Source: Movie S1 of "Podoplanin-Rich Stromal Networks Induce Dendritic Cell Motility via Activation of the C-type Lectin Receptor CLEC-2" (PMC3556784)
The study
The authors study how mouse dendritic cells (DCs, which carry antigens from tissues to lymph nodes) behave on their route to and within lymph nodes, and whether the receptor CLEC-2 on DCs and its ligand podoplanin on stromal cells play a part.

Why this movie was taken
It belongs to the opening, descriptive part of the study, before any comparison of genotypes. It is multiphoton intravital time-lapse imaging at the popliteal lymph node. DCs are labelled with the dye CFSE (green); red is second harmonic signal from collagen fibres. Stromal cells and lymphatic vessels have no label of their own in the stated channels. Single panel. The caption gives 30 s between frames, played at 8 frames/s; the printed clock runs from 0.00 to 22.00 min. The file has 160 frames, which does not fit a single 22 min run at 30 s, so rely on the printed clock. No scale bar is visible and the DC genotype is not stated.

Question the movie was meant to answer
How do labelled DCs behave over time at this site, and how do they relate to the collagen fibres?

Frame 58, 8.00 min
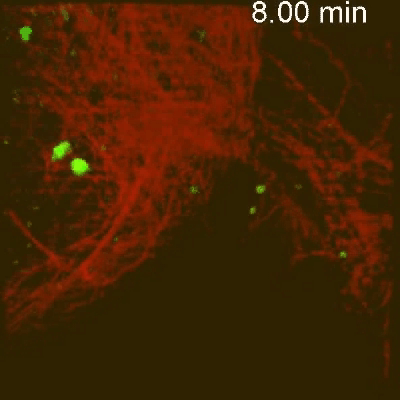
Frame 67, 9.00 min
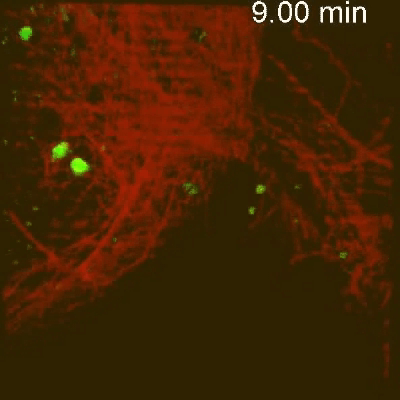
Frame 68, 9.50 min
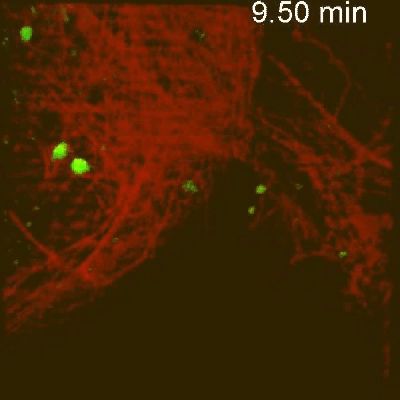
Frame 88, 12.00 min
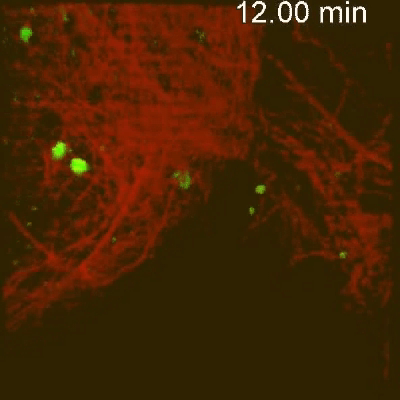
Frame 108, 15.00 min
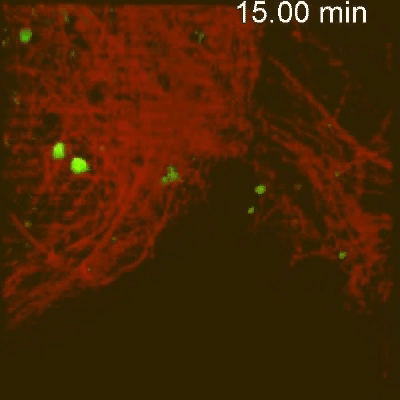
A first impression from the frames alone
One dim cell probably crawls in stop-and-go steps while bright cells at the same site stay arrested. Seen: from 8 min the dim body gathers, puts out a lobe toward the paired DCs, shows two lobes with a waist at 12.5-13 min and one compact mass by 14 min, slows into several lobes at 15-17.5 min, then advances again by 19 min. The pair and the nearby small bodies hold their places, so sideways drift is not the cause. Established: DCs move through matrix gaps by actin protrusion and actomyosin contraction of the rear. Inference: a tissue-wide block does not explain the arrest of the other cells; cell state or local stromal contact could. It is one moving cell, and a drifting depth cutting an oblique cell could produce part of the path.

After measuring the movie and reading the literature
One immune cell crawls while its neighbours stay
At the edge of a mouse lymph node, one of seven tracked labelled bodies, a dim dendritic cell, creeps through collagen at an uneven pace without a clear stop while the other six stay put, and the paper's own supplementary figure already maps this cell's path and shows most of its neighbours as static.

A test that could not be run comes first: without the original z-stacks, a drifting depth cannot be fully excluded. And one test came out against the finding: the cell slows but shows no clear stop.

A dendritic cell arriving at a lymph node must work through the collagen at its edge. Here, 1 of 7 tracked labelled bodies does so while six stay put. Only three of those six are cell-sized.

The moving cell is real. It is first segmented at 7.5 min and then travels 41 px in 14.5 min. From 8 min the six others move 0.8-2.3 px, and collagen about 1.5 px or less, so sideways drift is excluded. The cell splits into two lobes at 12.5-13 min and is one mass at 13.5 min.

Its pace is uneven, from 1.97 to 5.42 px/min over 2 min windows, but its slowest window still beats the fastest of any static body, 1.02 px/min. In the slow phase the dim leading edge keeps advancing at three of four thresholds. 'Variable-speed crawling' fits; 'stop-and-go' does not. An inchworm cycle is possible but rests on one fading cell.

Depth drift is disfavoured. Cell steps do not follow collagen change significantly across the field (rho 0.21, p 0.29) or locally (rho 0.26, p 0.19; detrended 0.13, p 0.50). All three coefficients are positive, though, and local change is lower in the slow phase, so the test is weak. The late green-to-orange fading also happens to a stationary dot, so it does not show the cell diving under collagen.

Movement and stillness are seen; their causes are untested. The neighbours may be at other depths, dead, or debris, and one bright cell lost a tail-like bulb. Excluding a tissue-wide block is therefore only a weak inference.

The source paper already shows the core. Figure S1B is this field, with the cell's path in colour and neighbours in white, defined as static, and the text calls it squeezing between collagen fibres to enter the node. The legend's 'Figure S4B' is a mislabel; that panel is chemokine mRNA. What remains is the uneven pace of one cell. Intermittent movement with mixed arrest is already quantified in skin lymphatics (PMC6440485), and migrating and sessile dendritic cells coexist in the popliteal sinus (PMC6120996). The paper's slice movie shows both behaviours too.

Verdict: a true observation, overstated in its 'stop', plotted by the authors and ordinary for dendritic cells.

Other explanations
1. Depth drift through a stationary oblique cell makes the path (about 10%). For: whole-field collagen decorrelates (7 min correlation 0.66 at the start); a stationary dot also turns from green to orange; both collagen-change correlations with cell step are positive though not significant (whole-field rho 0.21, p 0.29; local rho 0.26, p 0.19; detrended 0.13, p 0.50); local change is lower in the slow phase. Against: local change per 30 s at the fastest phase (0.0128) is below that before it (0.0162) and just after it (0.0169, when the cell slowed); lobes appear and merge. With 28 steps the test is weak, so drift is disfavoured, not excluded.
2. Two or more cells appearing in turn (about 5%). For: two components at 12.5-13 min. Against: continuous track without gap or outsized jump.
3. Lateral tissue drift (<1%): six static bodies and collagen rule it out.
4. The pace change is only redistribution of brightness or fading (about 35% for the 15.5-18 min slowdown): the dim front advances at three of four thresholds.
5. Late fading means passage beneath collagen: cannot be separated from depth drift.

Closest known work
Nearest: PMC3556784 (source, opened): same movie; Figure S1B shows path and static neighbours. Left over: only the uneven pace of one cell.
PMC6440485 (opened at passages): DCs in ear lymphatic capillaries, about 15% continuously patrolling, about 75% intermittently arresting and patrolling, about 10% wholly arrested in 60 min. Same: uneven movement and mixed behaviour; differs: site, and many cells quantified. It covers the left-over kind of behaviour.
PMC6120996 (opened at passages): popliteal node after intralymphatic injection, with migrating DCs and DCs 'remaining sessile in the SCS for entire observation period of 2 h'. Differs: explanted node, Ca2+ focus.
PMC7265309 (opened at passages): DCs make and retract exploratory protrusions in confined geometry, in vitro with reporters.
PMC2583051 and PMC7048855 (abstracts only): crawling dermal DCs; T cells arresting then migrating on the sinus floor.

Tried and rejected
A true stop: 0 found in 2 min windows. Lateral drift. Depth drift as pace-setter: not significant whole-field, local or detrended, but all coefficients positive and the test weak. My earlier argument that collagen change falls steadily holds whole-field but not near the cell, where it goes 0.0162, 0.0128, 0.0169, 0.0116, 0.0108. Green-to-orange as passage beneath collagen. Micrometre conversion: no scale bar in movie or S1B. First segmentations failed on box or threshold; the lower small body failed again in a check.

